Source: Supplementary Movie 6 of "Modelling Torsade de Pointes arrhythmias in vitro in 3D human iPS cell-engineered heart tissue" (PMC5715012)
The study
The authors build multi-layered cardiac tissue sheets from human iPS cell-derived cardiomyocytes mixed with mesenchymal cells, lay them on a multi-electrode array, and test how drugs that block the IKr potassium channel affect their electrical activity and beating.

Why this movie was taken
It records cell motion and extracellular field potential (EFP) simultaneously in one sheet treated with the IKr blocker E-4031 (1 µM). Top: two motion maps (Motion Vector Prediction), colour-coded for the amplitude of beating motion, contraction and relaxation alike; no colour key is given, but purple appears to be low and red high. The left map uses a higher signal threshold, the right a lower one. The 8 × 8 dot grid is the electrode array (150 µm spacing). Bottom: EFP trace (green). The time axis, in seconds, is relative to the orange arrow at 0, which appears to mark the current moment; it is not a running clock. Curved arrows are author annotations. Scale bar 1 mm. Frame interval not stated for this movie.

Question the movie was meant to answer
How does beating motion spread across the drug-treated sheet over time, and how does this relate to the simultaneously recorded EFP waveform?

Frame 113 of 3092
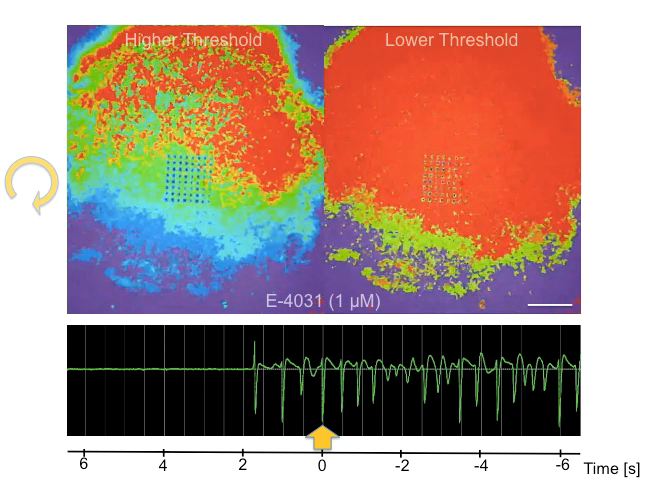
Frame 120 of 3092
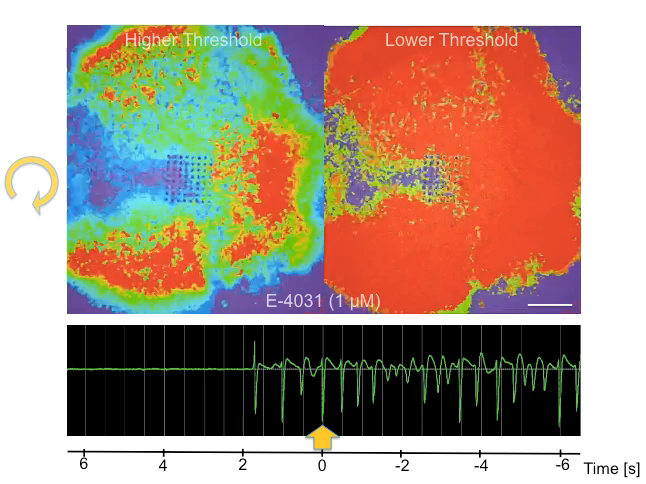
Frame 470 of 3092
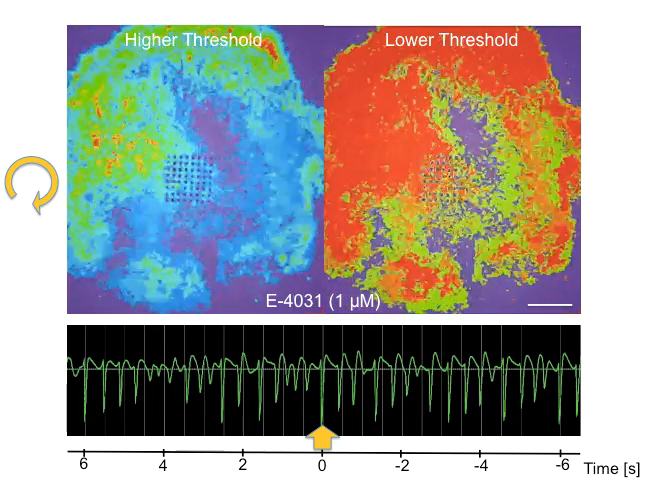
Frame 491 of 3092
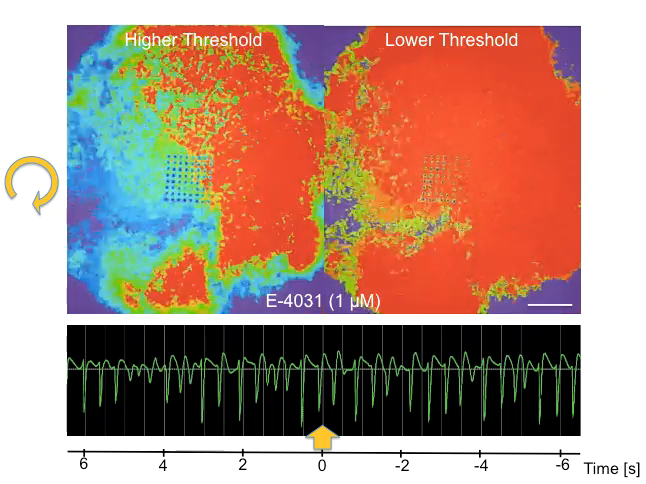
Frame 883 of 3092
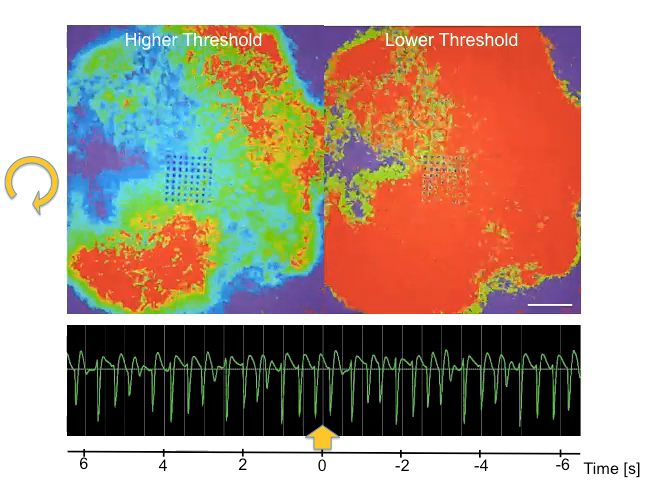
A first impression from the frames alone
The sheet returns to nearly the same mechanical state every ~3 s, while the EFP groups recur about twice as often. Frames: the map at 353 closely resembles 530 (diagonal quiet band across the array, lower left strongly moving), and 442 resembles 618 (quiet strips below the array and across the lower right). The two pairs are 177 and 176 frames apart, about 2.9 s at the rate judged from trace scrolling. The notes give ~3.2 s for recurrence later in this period and ~1.6 s for EFP groups. Inference: if the beat phase also matches at each return, the slow wandering may be locked to a whole number of beats, giving a near-repeating meander instead of irregular wandering. An electrode inside one simple circular core path would be expected to see one modulation per circuit. About two per circuit suggests an elongated path, a second source, or a mechanical pattern with two quiet sectors per cycle. Sampling every ~88 frames could favour apparent matches, so the score is moderate to high, not higher.

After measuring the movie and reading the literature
Spiral centre circles every three seconds, then wanders
In one drug-treated heart-cell sheet, the quiet centre of a spiral beating wave circled clockwise six times in a row at about three seconds each, then wandered irregularly, and spike size at the one electrode shown rose and fell with the circuit, with a weaker twice-per-circuit part.

What could not be tested comes first. There is no voltage map for this sheet, only one electrode trace of unknown position, and motion maps sampled at 10 Hz. Mechanism is therefore inferred.

The first reader saw the sheet return to nearly the same mechanical state every ~3 s. One of the two pairs offered is a real match (353/530, r 0.76); the other is not (442/618, r 0.16). The full series is better evidence: beat-averaged maps recur at 3.03, 6.15 and 9.28 s, above every block-shuffled null.

What recurs is a circulation: one quiet sector turning clockwise at 0.33 Hz, with a two-sector overtone, pivoting beside the electrode array early on. It is near-regular for only part of the movie. In the first ~19 s, six of six circuits last 2.9-3.4 s. From about 19 to 41 s they range from 1.6 to 10.8 s, so overall only 8 of 13 fall within 2.5-3.7 s (null 95% 5, maximum 8). A tighter filter gives 11 of 14, but its null reaches 11, so I do not rely on it.

The electrical trace follows the same cycle. Spike height varies once per circuit in all three thirds (roll test p at most 0.02) and twice per circuit in the first and last thirds but not the middle (p 0.33). 'Twice as often' is thus a secondary part, equal to the main rhythm only in the first 15 s. An electrode near the pivot is one possible reason (about 50%), since motion at the array shows the same overtone in those thirds. A second source is not excluded.

Locking to a whole number of beats is not supported. Indices in the first and last thirds lie inside chance while synthetic locking scores 0.68-0.84. Against my reading, the first six circuits do hold a near-constant 8-10 beats, and the whole-record index just passes its null (0.18 vs 0.17).

Repetition is weak. Movie 10 recurs at 2.83 s with an early one-sector mode; Movie 7 does not; the short anchored Movie 4 lacks a clean one-sector mode but has a small 2.35 s bump.

The paper partly has this: its legend says the centre moves clockwise, and Fig. 3e draws centres returning about every 3 s with similar field potentials. It gives no period and defines meander as chaotic. Regular meander with repeating local patterns is known from simulation, drift-driven polymorphism from other work, and multi-component pivot electrograms from models. What is left is a measured period and harmonic split in one sheet: a modest refinement.

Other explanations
1) Whole-number beat locking: about 7%. For: the first six circuits hold 8-10 beats (tight filter 10,8,8,9,8,8), and the whole-record 9:1 index is 0.18 vs null 0.17 (p 0.024). Against: first- and last-third indices are at most 0.24, inside shuffled-interval nulls, where synthetic 8:1 locking gives 0.68-0.84; later circuits hold 4-29 beats. Steady rates of both rhythms would also give near-constant counts. Weak beats may be missed.
2) Second source or standing two-sector pattern: about 12% as the cause of doubling. Against: the periphery is one sector at 0.33 Hz. For: mixed middle third. Needs voltage imaging.
3) Artefact (sparse stills; aliasing of ~2.66 Hz beats at 9.9 Hz): about 5% for the 3 s cycle, since the EFP (25 ms per pixel) and the authors' centre marks show it too. The mechanical 0.64 Hz part may include aliasing, a test I could not run.
4) Irregular wandering with brief regular spells: this describes about 19-41 s better than periodic meander does, about 65% as the whole-record description.

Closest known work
Nearest: PMC5715012, the source (opened by passages; figures viewed): same sheet, clockwise motion, recurring centre marks with similar EFP. Left as new: the ~3 s period, its duration, the once/twice-per-circuit EFP split.
PMC10363137 (opened, passages): simulated tissue; 'regular meandering of the spiral wave manifests by repeating patterns in the time series'. Same kind of recurrence; differs in being simulated voltage.
PMC10948600 (opened, passages): TdP review; rotor cores swirl around a refractory island in rabbit heart; drift of one spiral can give polymorphism by a Doppler effect. No 3 s period in passages read.
PMC4234245 (opened, passages): simulated rotors; electrograms at the pivot are multi-component, at the periphery clean, also with meander. Same idea of pivot-dependent electrograms; no slow circulation rhythm in passages read.
PMC5433700, PMC4816549: search summaries only.

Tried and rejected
1-D trace matching failed (gridlines, wrong shift sign); 2-D matching worked.
Rejected: the 442/618 pair as evidence; EFP doubling as the main or lasting rhythm; regular circling throughout the movie.
Whole-number locking: tested with shuffled-interval null and synthetic positive control, not supported; six regular circuits are few.
Tight 0.2-0.5 Hz filtering: its own null reaches 11 circuits, equal to the 11 of 14 observed, so the loose filter and unfiltered recurrence carry the claim.
Could not run: 64-electrode comparison, voltage phase singularities, map sampling above 10 Hz, centre-versus-periphery beat-rate difference (beat harmonics near the sampling limit).

